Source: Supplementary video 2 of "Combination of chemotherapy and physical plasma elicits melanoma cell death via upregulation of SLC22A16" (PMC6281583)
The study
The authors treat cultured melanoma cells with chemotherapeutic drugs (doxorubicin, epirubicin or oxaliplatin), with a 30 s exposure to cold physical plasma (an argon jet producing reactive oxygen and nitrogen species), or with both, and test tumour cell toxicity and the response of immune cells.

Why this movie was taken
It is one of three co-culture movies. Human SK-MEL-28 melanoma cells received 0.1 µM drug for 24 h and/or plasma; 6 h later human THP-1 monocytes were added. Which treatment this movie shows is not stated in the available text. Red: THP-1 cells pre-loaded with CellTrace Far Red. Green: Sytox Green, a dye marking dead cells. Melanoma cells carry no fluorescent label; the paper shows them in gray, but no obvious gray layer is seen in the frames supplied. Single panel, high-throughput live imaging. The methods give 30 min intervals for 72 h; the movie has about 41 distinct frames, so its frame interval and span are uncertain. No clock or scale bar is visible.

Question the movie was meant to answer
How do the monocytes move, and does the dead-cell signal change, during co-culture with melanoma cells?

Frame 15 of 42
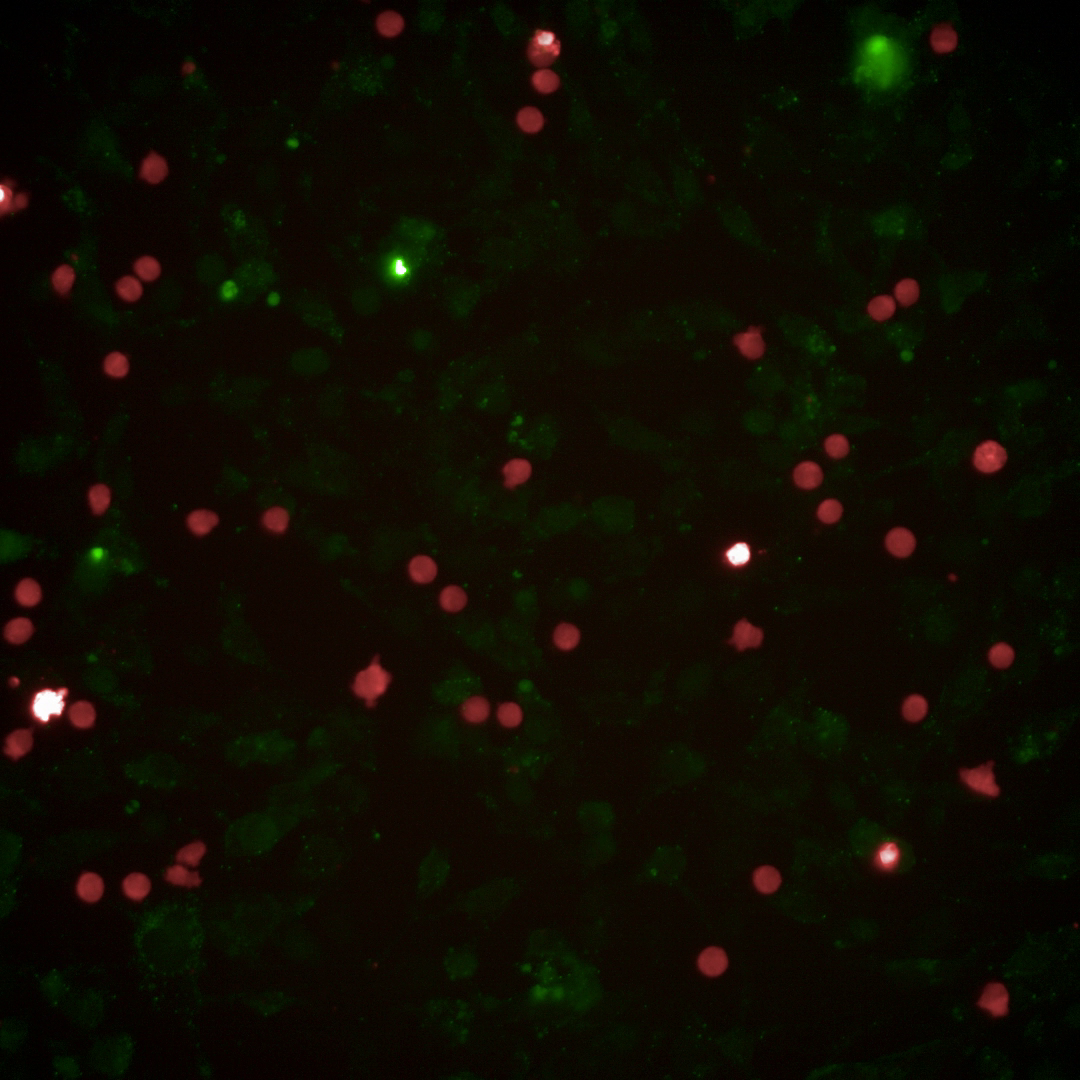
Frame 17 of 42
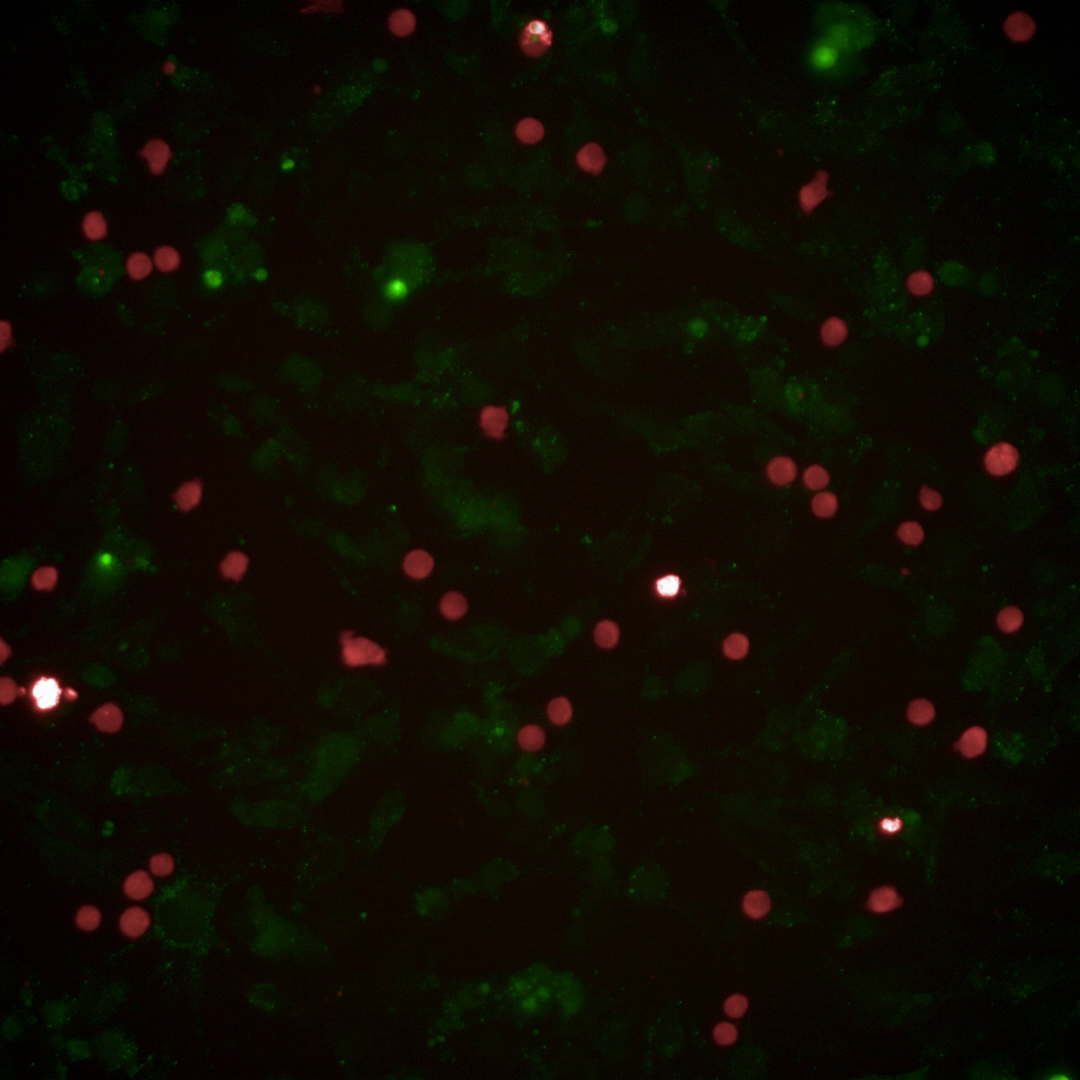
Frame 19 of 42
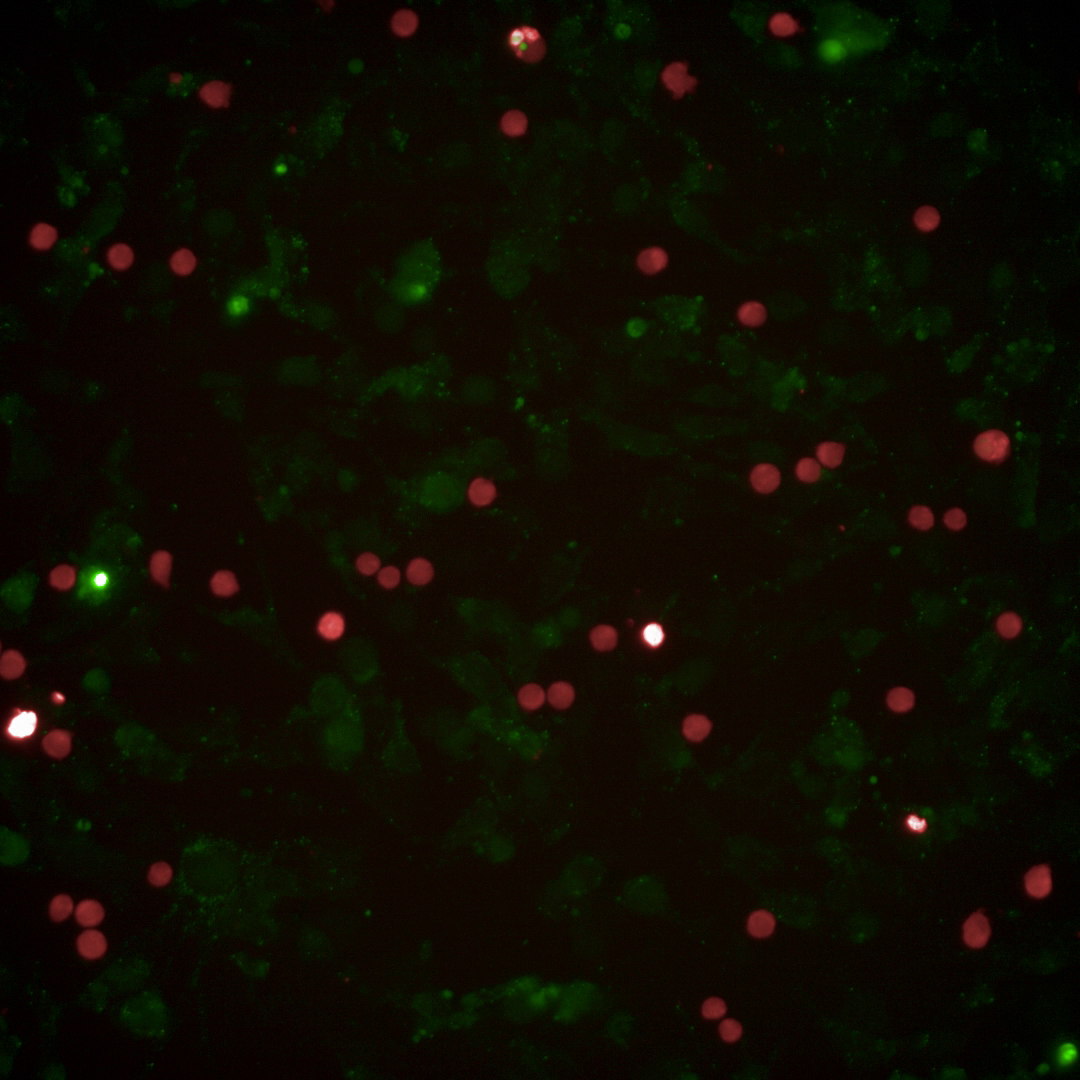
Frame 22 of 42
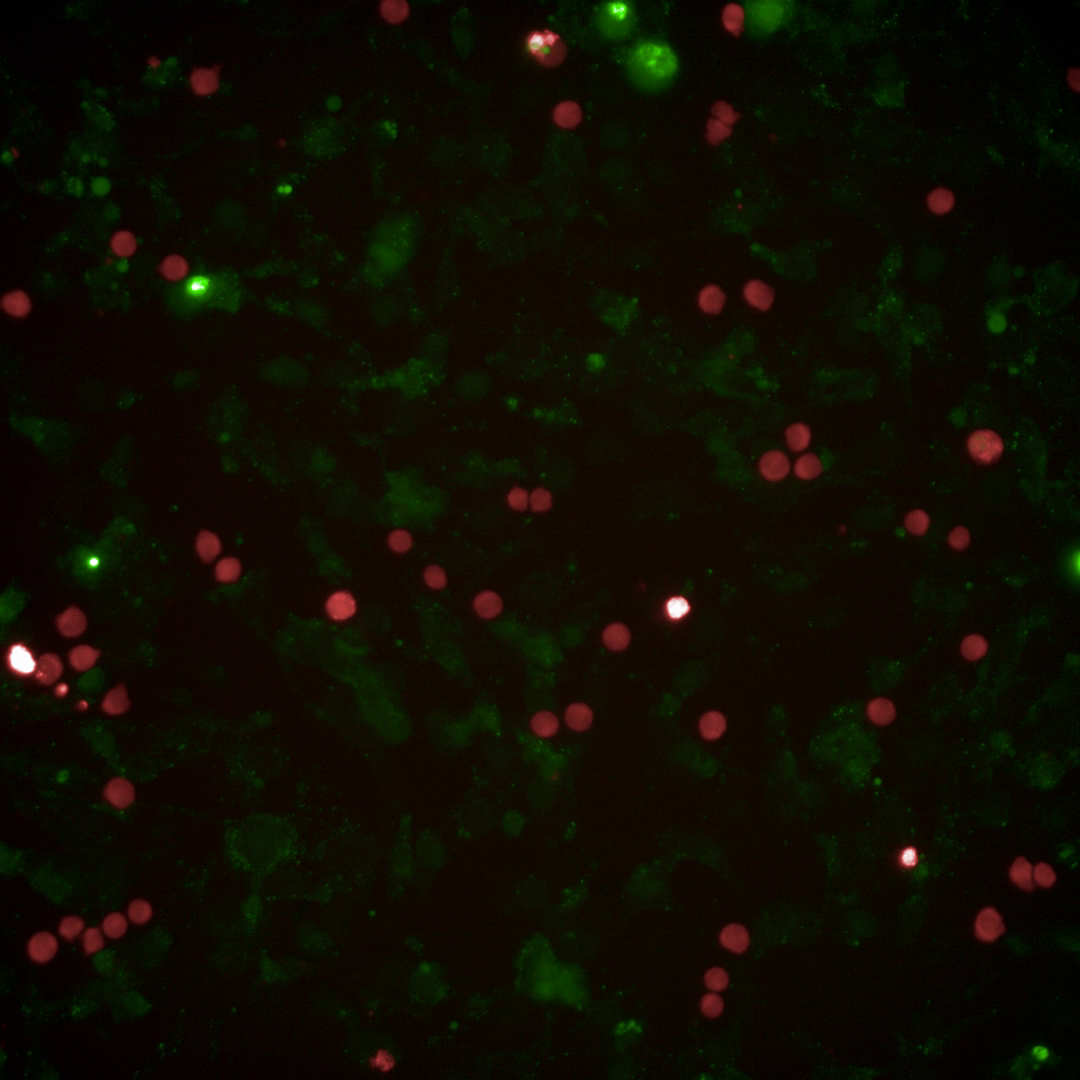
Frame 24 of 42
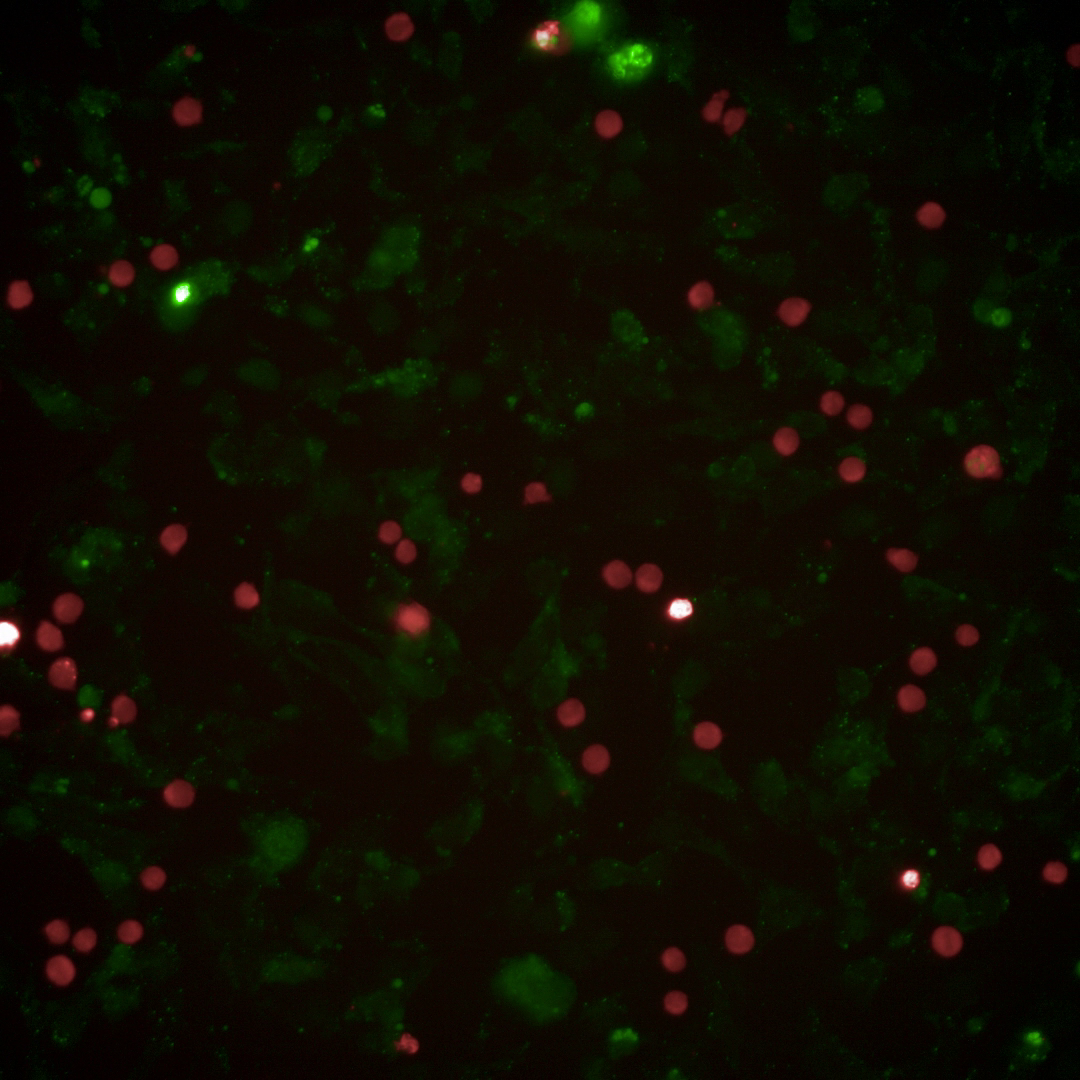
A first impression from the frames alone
Weak Sytox-channel signal spreads through whole cell bodies, often granular and with darker round interiors. Spindle-shaped and angular cells become visible without a bright nucleus; some late cells show rim-like signal around a darker interior. Classic Sytox entry should strongly stain nuclear DNA, so this pattern argues against simple membrane failure in most of them. Possible sources are lipofuscin or stress autofluorescence in therapy-induced senescence, autophagic or lysosomal material, cytoplasmic RNA staining after limited entry, drug fluorescence or rising display gain. This differs from the few intense death events and could inflate an area-based death readout.

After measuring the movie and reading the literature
Mobile melanoma cells faintly glow in dead-cell channel
Over the movie many melanoma cells slowly gain a faint, speckled glow in the channel meant to mark dead cells, while most of those followed still move and few turn brightly dead nearby, so faint green area alone is not a safe measure of cell death.

Sytox Green should stay out of living cells and light up the nuclei of dead ones. In this melanoma-monocyte co-culture, melanoma-shaped bodies slowly become visible as faint, speckled forms beside a few intense ones. What that signal is cannot be settled: the decisive tests (a dye-free well, spectra, nuclear and lysosome stains, a second dead-cell dye) do not exist for these movies.

The signal itself is real. The background stays nearly flat while the weakly lit area grows from 1.8% to 22.3%, in 16 of 16 tiles and 38 of 40 steps (area above 30), beginning before frame 15. Display gain and monocyte bleed-through are excluded by the monocytes' own colour ratios. The texture is granular: 5.1 against 1.4 in smooth monocytes.

The first reader's dark interiors exist but are a minority: about 4 of 24 random weak bodies. In four hand-picked cells the centre is 41-70% of the ring, yet above background, so nuclei are dimmer, not shown to be dye-free. An automatic count failed its control.

Are these cells dead? At frame 39, 0 of 143 weak bodies chosen away from bright objects have a nucleus-sized patch at dead-cell level, though 11 reach 60. From frame 30, 11 of 126 later have a bright object within 30 pixels, against 8% at random places; from frame 35 it is 8% against 5%. Most trackable bodies move at least 5 pixels per step: 53 of 73 early, 80 of 126 late. Movement can be passive and the neighbour test does not follow cells. I infer (about 80%) that most weak bodies are not ordinary Sytox-filled dead cells.

For the source I lean to endosomal or lysosomal dye or debris uptake (45%), then autofluorescence (35%) and slow leak (15%). Sytox in free cytosol reached nuclei after about a minute elsewhere, which does not fit the persistent dark interiors. Senescence is untested.

Video 3 repeats the pattern. Video 1 lacks it, but its green black level is clipped. No movie's treatment is named.

The passages I read do not mention the faint signal or give a cut-off; Fig. 7a shows only discrete green bodies. A permissive area readout would give 10.0%, a strict one 0.52%, but the paper reports segmented cells, so an effect on its counts is not shown. Stress-raised green autofluorescence, lipofuscin in treated melanoma and plasma-induced lysosomes are known. This is a caution about a dead-cell dye, a new case of a known kind.

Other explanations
1. Autofluorescence (flavin, lipofuscin) from stress, senescence or imaging light, about 35%. For: cytoplasmic, granular, slow, absent from THP-1; known green lipofuscin in etoposide-treated melanoma and green autofluorescence rise in hypochlorite-treated HeLa. Against: nothing decisive. Needs a dye-free well; not available. Senescence untested.
2. Slow membrane leak or early dying, about 15%. For: 11 of 143 weak bodies reach 60 or more in a nucleus-sized patch; some bright nuclei adjoin weak cytoplasm; compact bodies in the gallery. Against: later brightening near random rate and continued motion. Needs a second dead-cell dye.
3. Sticky DNA or debris on cell surfaces, about 3% as main source. Could explain puncta, less the diffuse cytoplasm.
4. Doxorubicin/epirubicin fluorescence, about 1%. The paper reads DOX near 610 nm at 5 uM; here 0.1 uM was given before imaging and the signal rises; nuclear pattern expected (established knowledge).
5. Display gain, focus or red bleed, about 1%: flat background, fixed THP-1 colour ratio, growth in 16 of 16 tiles. Focus could change texture but hardly give 38 of 40 rising steps.

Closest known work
Nearest: PMC6092379 (opened): green autofluorescence rises in stressed bacteria, yeast and hypochlorite-treated HeLa. Same: oxidant stress, green channel, rising signal. Differs: flow cytometry, no Sytox, melanoma or plasma.
PMC5059874 (opened): green lipofuscin autofluorescence in melanoma made senescent by radiation or etoposide; no dead-cell dye, no imaging over time of this kind.
PMC5574961 (opened): Sytox Green enters cells opened by ultrasound, with cell viability tested by MTS, and goes to the nucleus in minutes; shows entry need not mean death, but the pattern is opposite.
PMC6733837 (opened): plasma causes lysosome/late endosome build-up in glioblastoma cells; plausible compartment, no Sytox.
PMC6482146 (abstract only): propidium iodide false positives in live bacteria through extracellular nucleic acid.
Left as new: only the description that melanoma cells in a Sytox co-culture movie gain slow, granular, mostly non-nuclear signal while still moving. No paper found showing that.

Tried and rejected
Automatic ring counter: failed its control (260 inverted v 233), replaced by a random gallery (about 4 of 24). Two apparent divisions of weak cells at frames 38-41: one round body becomes two without red inside, but crowded and at the end of the movie, so not used. Monocyte bleed-through: rejected. Video 1 as clean negative: rejected, black level clipped. Weak signal as a precursor of death: the position-based test gave near-random rates; cell-by-cell fate tracking was not done.

